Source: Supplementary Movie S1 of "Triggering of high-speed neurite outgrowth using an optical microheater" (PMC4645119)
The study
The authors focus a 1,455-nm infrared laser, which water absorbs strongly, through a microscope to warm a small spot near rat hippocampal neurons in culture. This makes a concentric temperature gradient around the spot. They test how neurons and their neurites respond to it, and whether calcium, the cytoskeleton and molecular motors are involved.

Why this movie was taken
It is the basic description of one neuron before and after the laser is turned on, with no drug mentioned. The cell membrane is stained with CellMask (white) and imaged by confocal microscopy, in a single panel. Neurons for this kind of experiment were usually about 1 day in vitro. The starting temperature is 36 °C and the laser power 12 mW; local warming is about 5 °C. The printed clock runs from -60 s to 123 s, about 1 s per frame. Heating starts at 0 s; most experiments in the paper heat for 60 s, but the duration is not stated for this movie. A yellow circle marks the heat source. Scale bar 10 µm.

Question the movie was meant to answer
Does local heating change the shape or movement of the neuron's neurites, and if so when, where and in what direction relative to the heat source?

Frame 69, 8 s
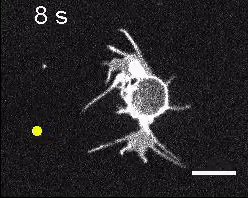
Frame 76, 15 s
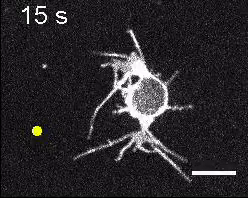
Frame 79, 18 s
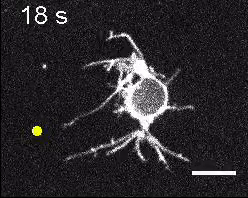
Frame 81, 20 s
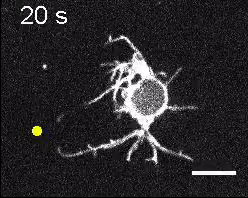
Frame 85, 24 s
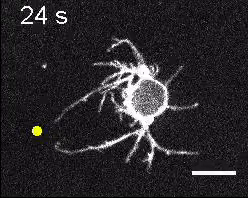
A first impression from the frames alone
Heating coincides with both growth-cone-like fans collapsing into thin strands, but only one pole rebuilds a dense mass after cooling. Seen: both poles carry broad webs at 1-8 s. By 18-29 s these are mostly separate thin strands, while thin protrusions lengthen all round the cell. After laser-off, webbing returns at the broad process at about 106 s and condenses into a dense knob by 112-123 s. The necked process keeps separate thin branches to the end. Known: lamellae need branched actin and filopodia need bundled actin, and the two networks compete for actin monomer in other cells. Inference: warming may shift actin and membrane from webs to filopodia, and recovery may be local rather than cell-wide. Dye dimming cannot explain it, because the webs stay absent when the signal rebounds at 61 s.

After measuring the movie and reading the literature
Warmed growth-cone fans split into thin strands
When one young neuron is locally warmed, the broad webs at both of its ends spread slightly and then split within about 30 s into thin strands, as the source paper already describes; after cooling one end partly thickens again, in this one cell only and by no more than its webs changed on their own before heating.

Three needed tests could not be run: F-actin imaging with Arp2/3 or formin inhibition, z-stacks, and repeated cells with long cooling. The causes below are therefore inferred.

This neuron carries a broad fan at each end. The fans are restless: the lower one grows by about half in under a minute without laser. On heating both enlarge slightly, then split. By 30-45 s the web has fallen from 636 to 260 px above and from 626 to 252 px below, while thin processes lengthen about fivefold. Dye dimming does not explain it: lower-pole gaps stay near background when signal partly returns at 61 s. The test is weaker at the upper pole, where strands overlap.

A similar change is seen in three of five other movies opened, S3, S10 and S12; the other two cannot be read. The loss of area is modest in S10, and in S12 the web was already shrinking before heat. The source paper reports the change: hand-like growth cones become long branches, with actin-driven expansion first and microtubule-driven reshaping later. Its Fig. 1d prints this cell before and after.

The first reader proposed a shift of actin from webs to filopodia; the paper credits microtubules. Away from the tubulin core, the untreated cell's thin parts roughly double their tubulin during heating. In the one cell with colchicine and taxol they gain none, yet strand length triples. Fig. S12b shows the same. Microtubule entry may thus not be needed to start the split, though it probably consolidates branches in untreated cells. This is one cell, tubulin-GFP may miss single microtubules, and colchicine may partly release when warm. Competition for actin monomer is untested.

The unequal recovery is real but narrow. By 118-124 s the upper web is at 69% and the lower at 43% of the value just before heating; against the first 20 s of the movie the figures are 73% and 63%, and wider masks nearly remove or reverse the difference. The knob sits 2-3 µm from the old fan's centre and the old fan area is not refilled. The gain equals spontaneous change, and none of three other movies repeats it. I read it as ordinary independent growth-cone behaviour.

Verdict: observation confirmed with corrections; its main part is in the paper; the rest is one cell. The lead worth following is the drugged cell.

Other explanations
A. Microtubule elongation causes the reshaping (paper, Fig. 5d). For: S10 tubulin enters strands; Capzb2 loss gives web-less, microtubule-filled endings. Against: S12, 1 of 1 drugged cell, strands without added tubulin. Sole cause about 20%; contributor in untreated cells about 80%.
B. Actin-monomer or membrane competition (first reader). For: web falls as thin length rises. Against: both webs expand first, and total area outside the soma rises from 2,523 to 3,840 px (threshold-dependent), so no simple conservation is seen. Untested; about 20%.
C. Contractile lamella collapse. For: transient collapse with partial recovery in NG108-15. Against: processes lengthen during the loss. About 10%.
D. Dye dimming or thermal quenching: real, but lower-pole gaps stay near background when signal partly returns. Below 5%.
E. Web lifting out of plane: not excluded by one plane; S3 bright field agrees by eye. About 10%.
F. Spontaneous fan loss without heat: S12 web falls before heat at a similar rate. For the main movie about 5%; for S12 area about 40%.
G. Recovery as a heat-position or pole-identity effect: no replicate; about 10%.

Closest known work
Nearest: PMC4645119 (source, opened): the same fan-to-branches change, partly the same cell. Left as new: web area over time in this cell, and the post-cooling inequality (1 cell). Strand formation without tubulin entry is already visible in its Fig. S12b; only the measurement and the reading are added.
PMC2748697 (opened in passages): Capzb2 loss in hippocampal neurons gives fork-like endings without lamellipodia, filled with microtubules; genetic, over about 48 h, not heat.
PMC3705140 (opened in passages): 11 of 25 collapsing NG108-15 growth cones collapse transiently, some with partial recovery of filopodia and a small lamellipodium; no heating, and filopodia fold rather than lengthen.
PMC7882613 (opened in passages): Arp3 loss in fibroblasts abolishes lamellipodia and raises filopodia through more FMNL2/3; slow, non-neuronal.
PMC4713067 (abstract only): Arp2/3 inhibition in DRG growth cones gives transient lamellipodial retraction, then recovery.
PMC11609584 (title and opening only): review of heating in live imaging.

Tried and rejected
A check failed on wrong coordinates; the soma and speck boxes of a check were misplaced and are not used. A 3-px opening at low threshold counts thick strands as web and weakens the effect; repeated at 3-5 px and three thresholds. Dimming tested by fixed region. Drift and duplicates rejected. Area conservation is uninformative because it depends on threshold. The first tubulin ratio included edges beside the tubulin core, so its falling S12 value (0.85 to 0.42) is replaced by the distal-only measure, which is flat. S8's flow panel was tried as an unheated control but shows no resolvable web. Searches found no other report of heat-induced, reversible web loss in neurons.

